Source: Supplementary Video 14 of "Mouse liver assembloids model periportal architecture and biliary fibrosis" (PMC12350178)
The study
The authors combine adult mouse hepatocyte organoids with cholangiocytes (bile duct cells) and portal mesenchymal cells in Matrigel, and ask how hepatocyte bile canaliculi and duct lumens are arranged and whether they work together.

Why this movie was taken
It is a comparison case, with an aberrant cholangiocyte-to-hepatocyte ratio and cholangiocytes not embedded in the organoid. Cholangiocytes carry membrane tdTomato (magenta). CLF, a fluorescent bile acid analogue, is shown on a pseudo-colour scale from blue (low) through green, yellow and red to white (high). SPY620-DNA marks nuclei in white, so white can mean either nuclei or the top of the CLF scale. Single merged view. The methods describe light-sheet imaging at 37 °C, with CLF (10 µg/ml) added one frame after the start. The printed clock runs from 0 to 870 min; the interval is not stated and some frames appear to be repeats. Scale bar 50 µm.

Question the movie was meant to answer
After CLF is added, where does its signal appear over time, and how does it relate to the hepatocytes and the cholangiocytes?

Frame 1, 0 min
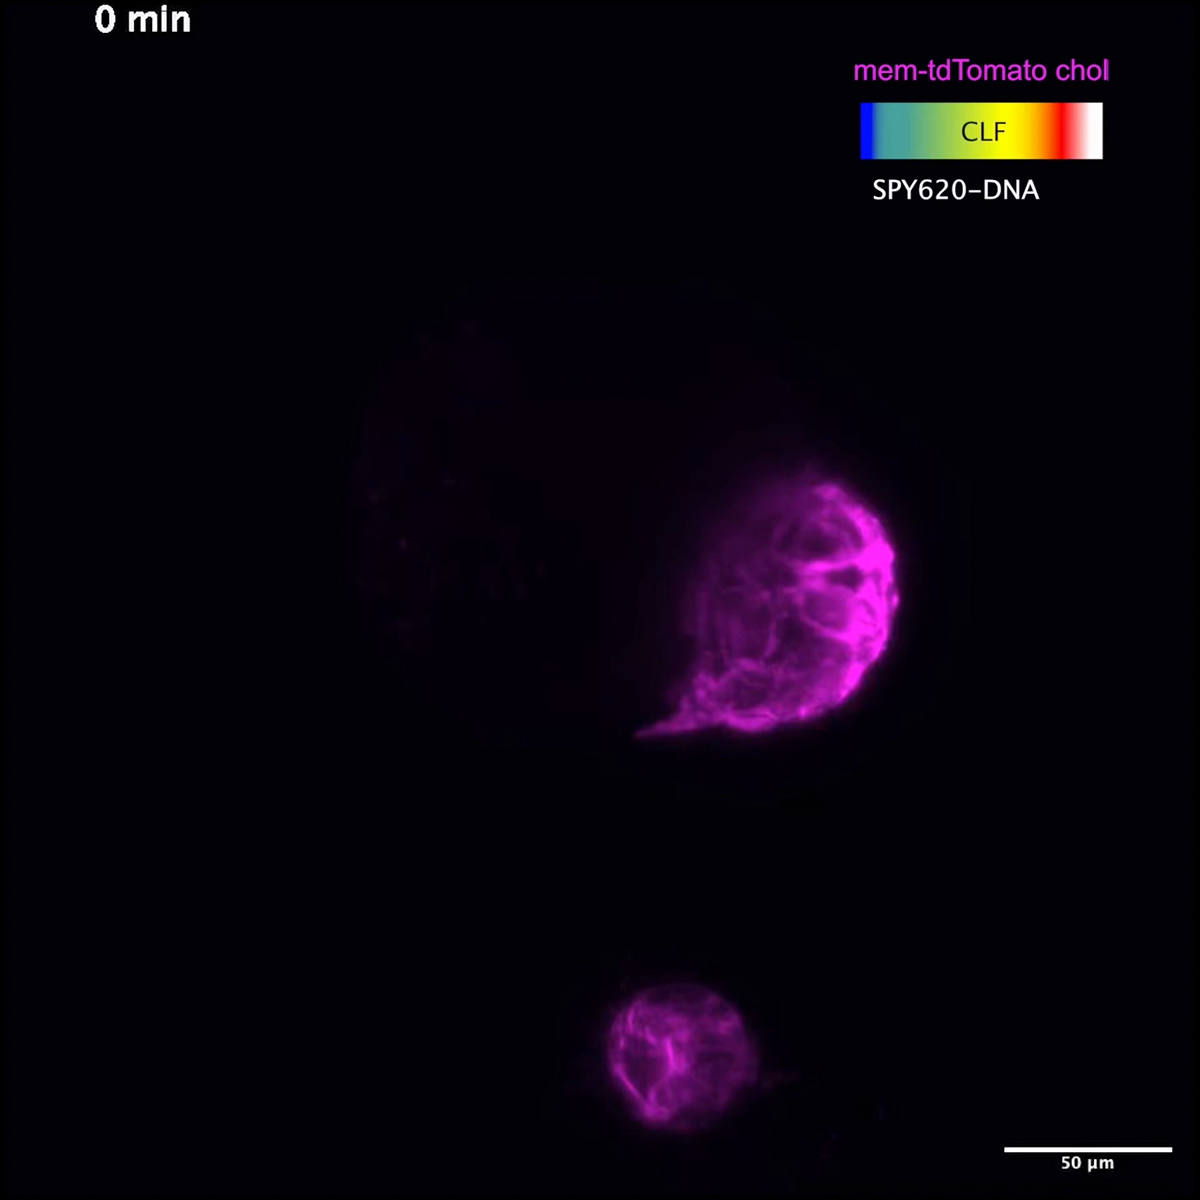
Hepatocytes and bile duct cells normally work as a relay. In liver, hepatocytes take bile acids from blood across their basolateral membrane (NTCP and OATP carriers) and pump them with ATP-driven exporters such as BSEP and MRP2 into canaliculi, narrow lumens sealed between neighbouring hepatocytes. Bile then drains into ducts lined by polarised cholangiocytes. CLF follows a similar uptake-and-export route, so its accumulation will test hepatocyte transport and whether canaliculi connect to a duct lumen. That connection needs cholangiocytes integrated among hepatocytes, and here their ratio is aberrant and they are not embedded.

At the start, the cholangiocytes have assembled into a cap, where membrane tdTomato outlines closely packed cells and is strongest along the outer, convex rim. A tapered extension at one edge suggests that cells are spreading or adhering along a surface. The hepatocytes are unlabelled and probably occupy the dark region beside the cap, where only the faintest haze hints at a larger body. A second cholangiocyte group, about 45 µm across, has rounded up alone, possibly as a cyst, though a lumen cannot be confirmed. No CLF signal is evident, as expected before addition, and nuclei are not yet discernible, so this frame gives the baseline without showing canaliculi or any hepatocyte–duct connection.

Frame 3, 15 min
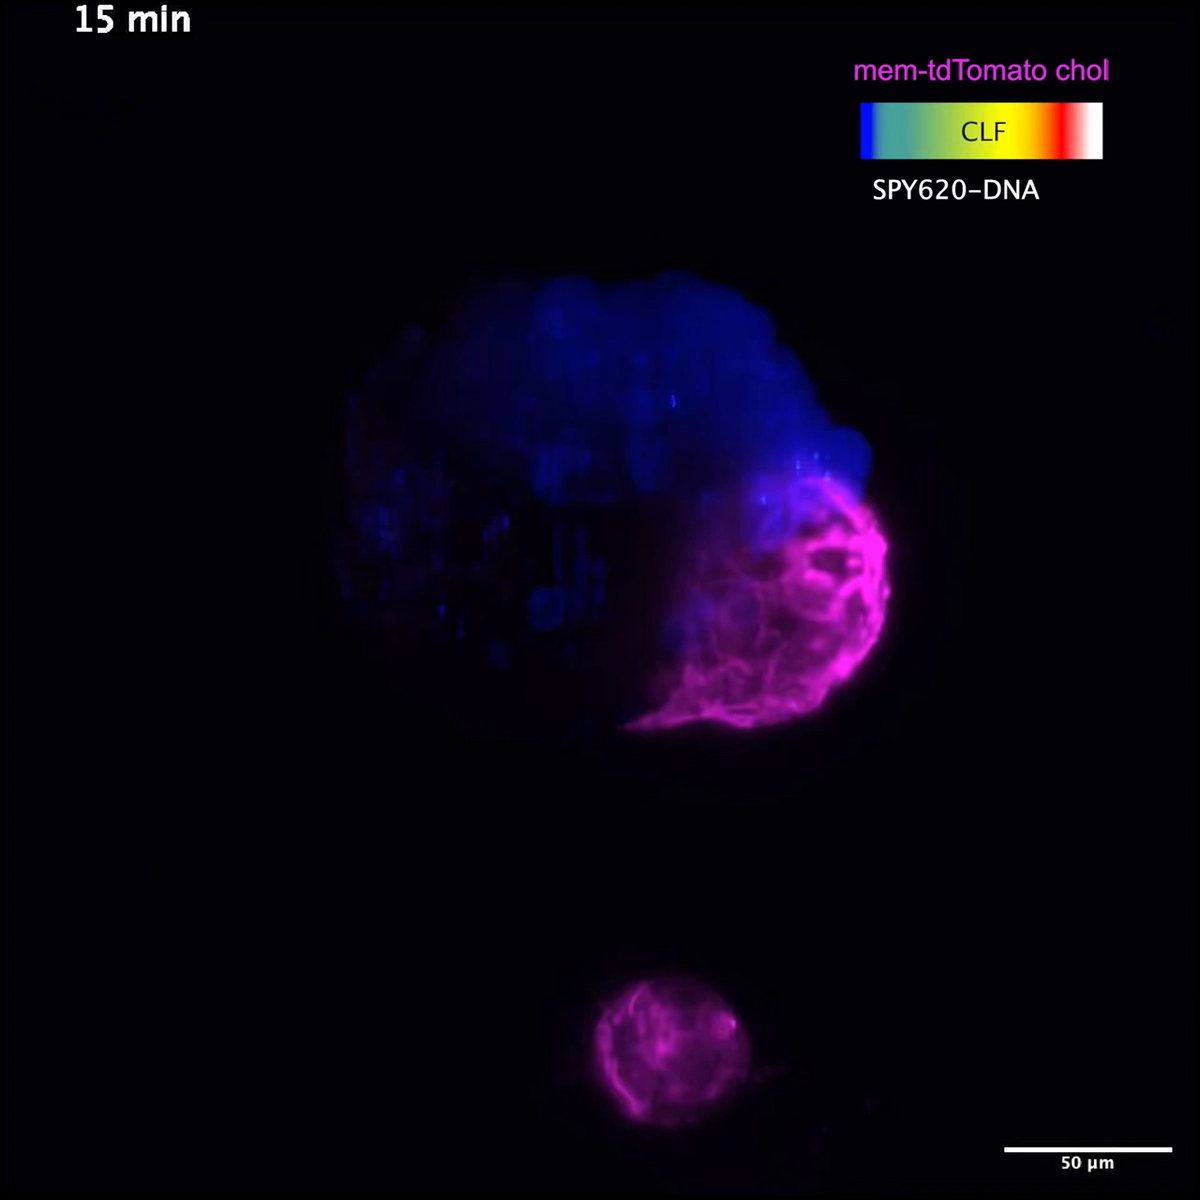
The hepatocytes have begun loading the bile acid analogue. Within 15 min, low, diffuse CLF signal fills much of a lobed body beside the cholangiocyte cap, revealing the hepatocyte organoid suspected earlier. Its bulging outline probably follows individual surface hepatocytes. The surrounding medium stays dark at this display setting, which favours cellular accumulation, most likely by basolateral NTCP/OATP carriers, although nonspecific binding could contribute.

Uptake looks uneven: the side far from the tapered extension is filled, while the opposite side shows only scattered patches. Those hepatocytes may be less active or reached later by CLF, or their light may be scattered. A few brighter specks near the cap's border could be first canalicular export or vesicles, but no branched canaliculi are resolved.

The separate cholangiocyte group shows no clear CLF, so loading follows hepatocytes. Signal overlapping the cap's border may come from hepatocytes above or below it and does not demonstrate transfer into a duct lumen.

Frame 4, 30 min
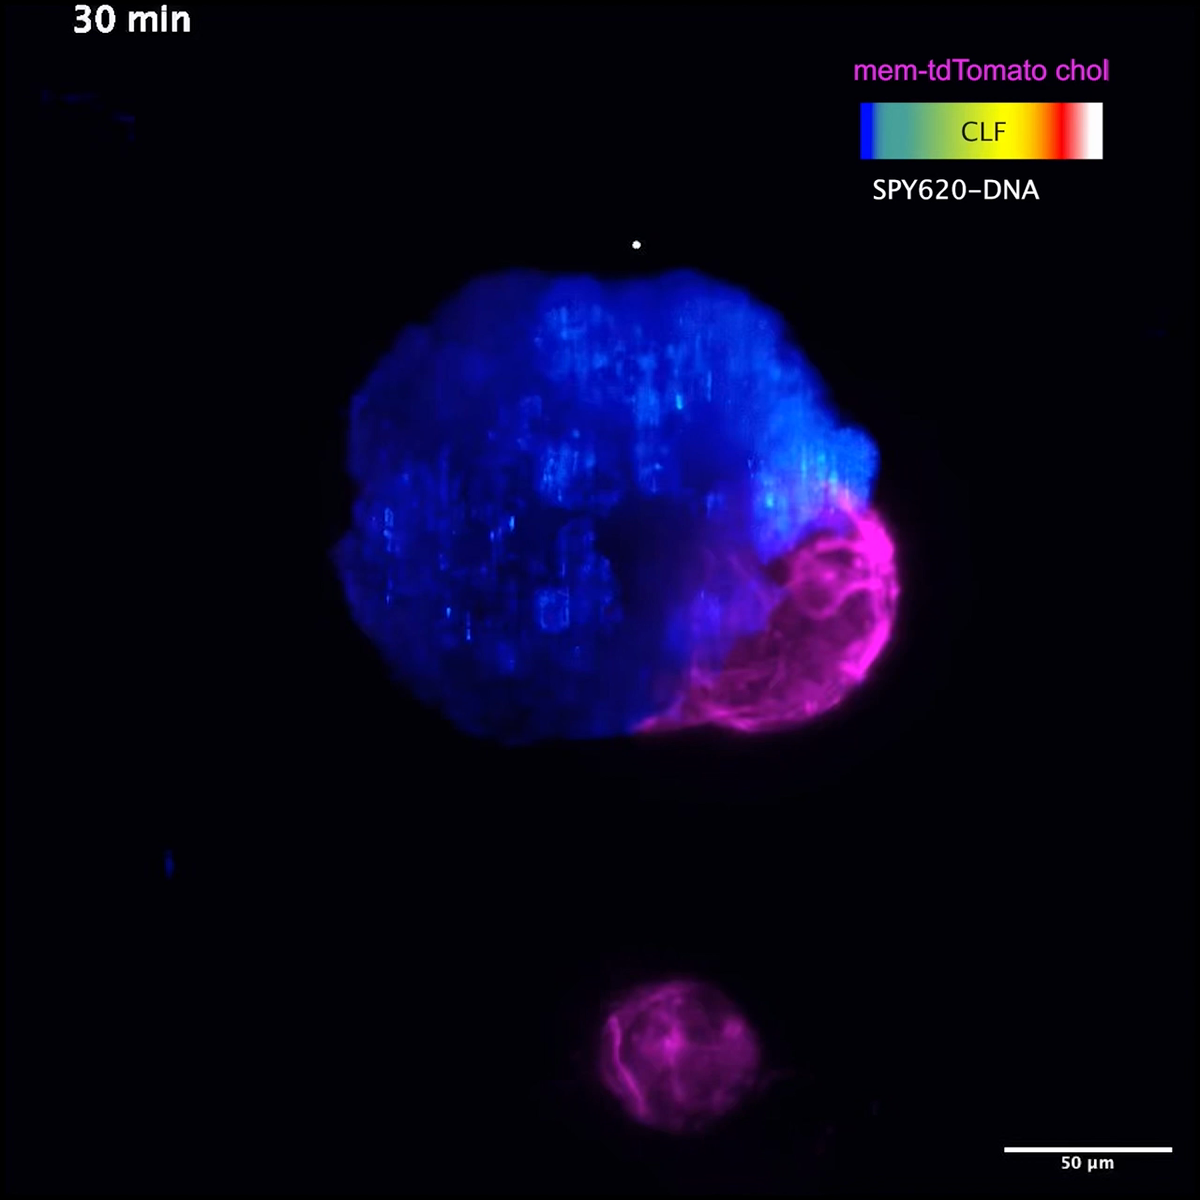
Hepatocytes throughout the organoid are now loading CLF: the region that held only scattered patches at 15 min has filled, completing a lobed body about 160 µm across. The lag there therefore looks more like slower delivery or uptake than an inability to transport, although these cells remain dimmer. CLF is strongest in the hepatocytes bordering one end of the cholangiocyte cap, where it was already evident. Better access, higher carrier activity or a clearer light path could explain this; it need not mean flow toward the cholangiocytes.

Several bright specks have intensified where they first appeared, suggesting CLF is concentrating in fixed sites, probably small canalicular pockets or vesicles. They remain separate, with no connected network resolved, and most signal is still diffuse, so uptake probably outpaces export.

The cap's membranes have rearranged slightly, but most of its interior and the separate cholangiocyte group lack clear CLF. Overlap along the cap's inner border still does not demonstrate transfer into a duct lumen.

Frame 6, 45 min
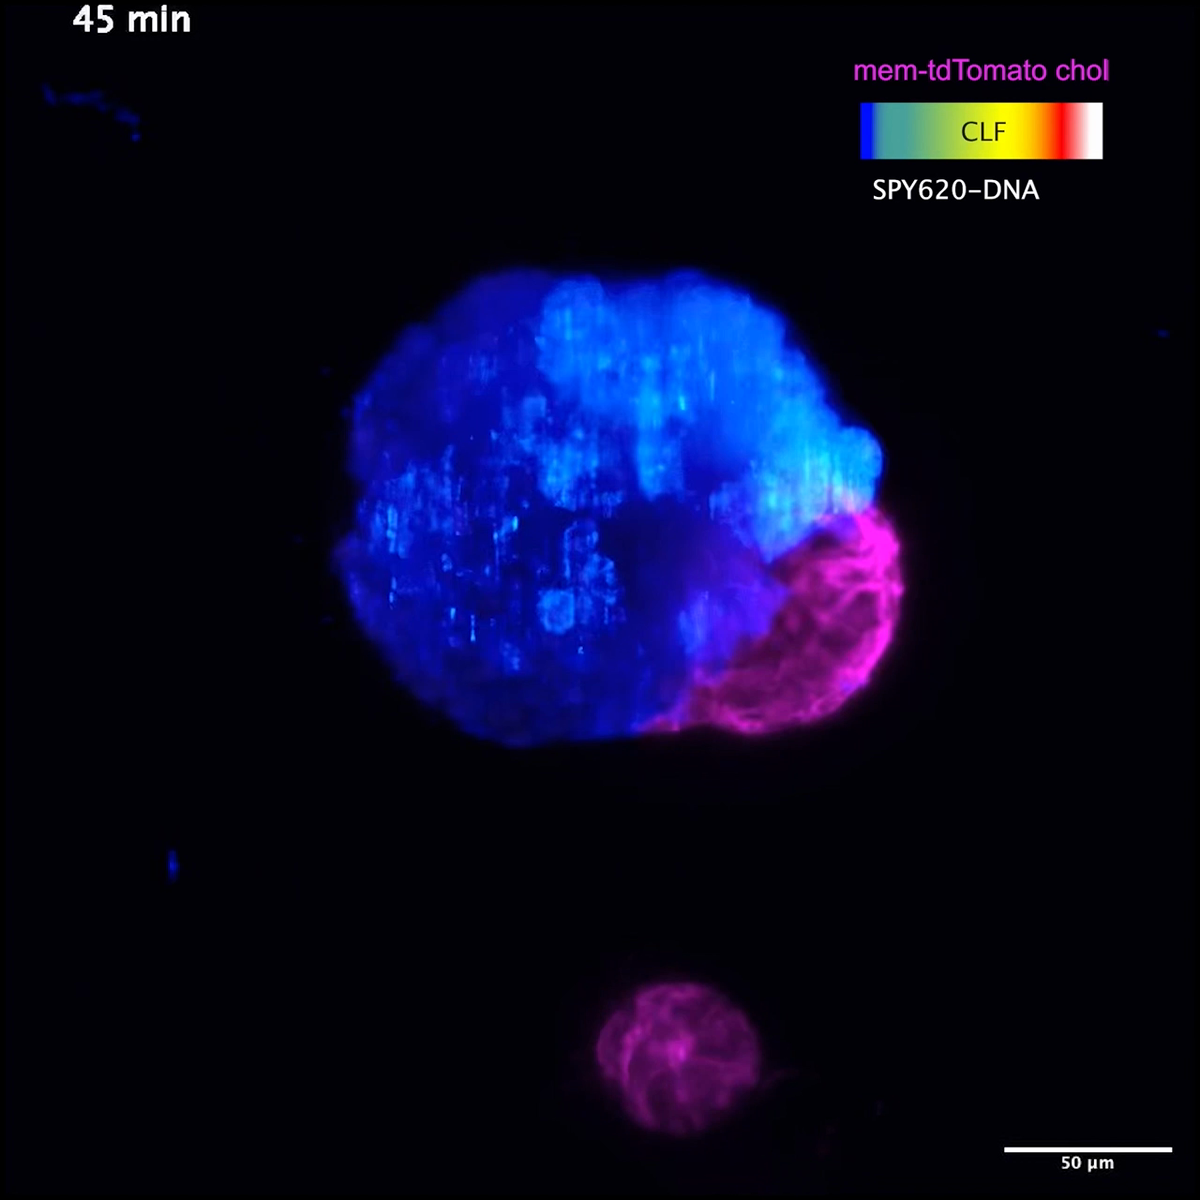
Hepatocytes are still taking up CLF faster than they clear it, and differences between them are widening. Those beside one end of the cholangiocyte cap, together with the lobe next to them, have brightened into a broad, fairly even field, as expected when the analogue builds up in the cytoplasm. This field ends abruptly along a lobed edge, so slow delivery alone, my earlier explanation, now seems less sufficient: neighbouring cells or lobes probably also differ in carrier activity or retention, although uneven light collection could exaggerate the step. Within the dimmer half, a few roughly cell-sized patches have filled too.

The early specks persist but stand out less where the surrounding cells have loaded, and no branching canalicular network has emerged.

Cholangiocytes remain mobile: the rounded membrane outline in the cap is no longer evident, and folds in the separate group have shifted. Neither shows clear internal CLF, so there is still no evidence of transfer to a duct lumen.

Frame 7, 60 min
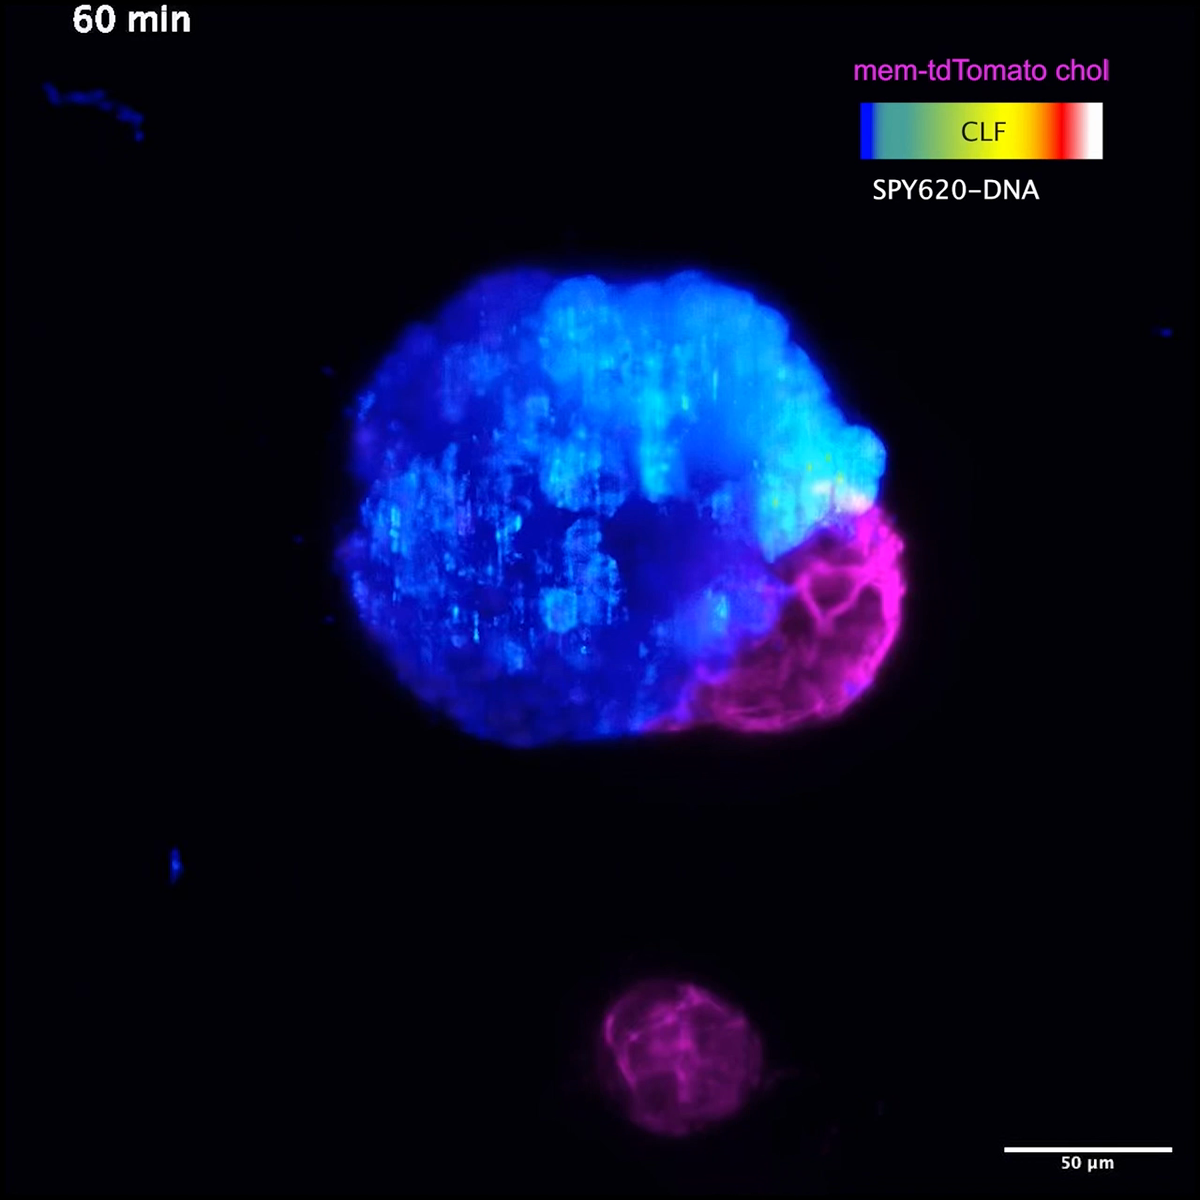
Hepatocytes keep accumulating CLF, and after an hour the signal still shows no sign of levelling off. The gain is largest in those already ahead: the lobe touching one end of the cholangiocyte cap and its neighbours brighten further. The dim half rises more slowly as more cell-sized patches fill, which supports lasting differences in uptake or retention between cells.

Within the brightest lobe, a few tiny foci now exceed the surrounding cytoplasm. Hepatocytes there may be starting to concentrate CLF in small canalicular pockets or vesicles, but the foci are isolated and do not form channels. The whitish patch where this lobe meets the cap is best explained by bright CLF overlapping tdTomato, not by peak CLF or bile entering a duct.

Cholangiocytes in the cap and the separate group show sharper, rearranged membrane outlines, consistent with continued remodelling or a shift in orientation. The dark spaces they enclose remain without clear CLF, so hepatocyte loading still has no visible ductal outlet.

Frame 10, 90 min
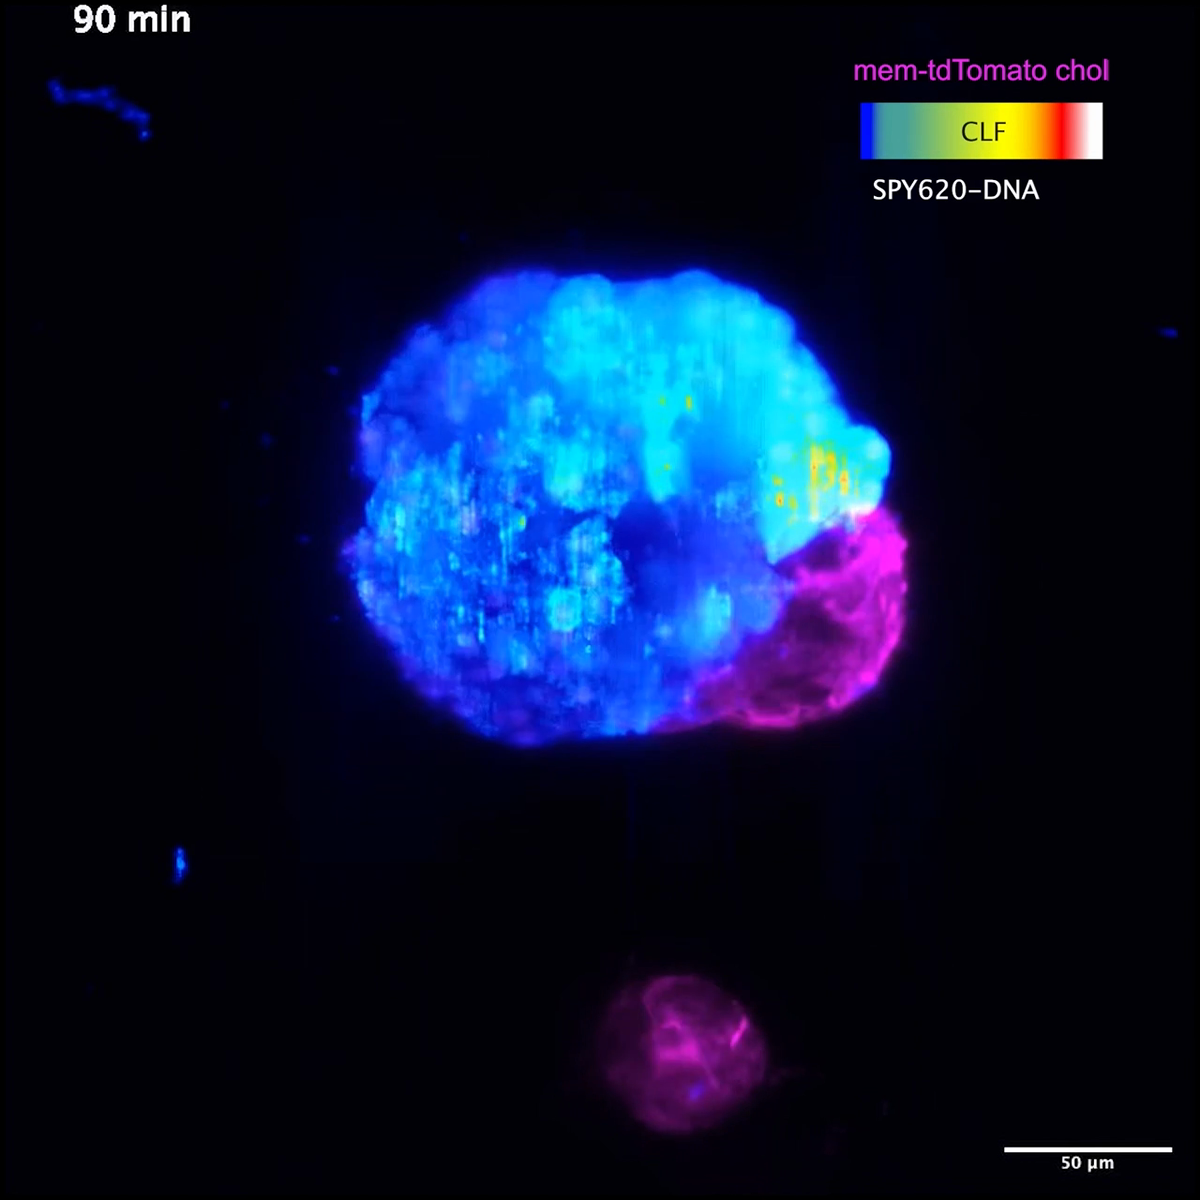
Hepatocytes in the lobe touching the cholangiocyte cap are now concentrating CLF above the level of their own cytoplasm. The few foci seen there at 60 min have grown into a cluster reaching the middle to upper part of the scale, mostly in the last 15 min, and a few more have appeared in the neighbouring lobe. Fixed, intensifying sites in the best-loaded cells fit ATP-driven export into small closed canaliculi, though vesicular storage is possible. Their streaky shape is partly optical, so it does not show channels. In another hepatocyte–duct culture CLF had reached canaliculi by 30 min (PMC8185093), and the paper's hepatocyte organoids show thin CLF channels within about 20 min. A mostly filled cytoplasm at 90 min therefore suggests weak export or poorly organised canaliculi here.

Diffuse CLF also rises everywhere, including the dim half, so uptake has not saturated. Debris brightens clearly in the same step, so part of it is probably nonspecific binding or imaging.

Cholangiocytes keep remodelling: the cap's angular membrane outline has gone. The overlap patch at its border shrank while CLF rose, supporting overlap over ductal entry. One faint CLF patch a few micrometres wide on the separate group is too small to indicate lumen filling.

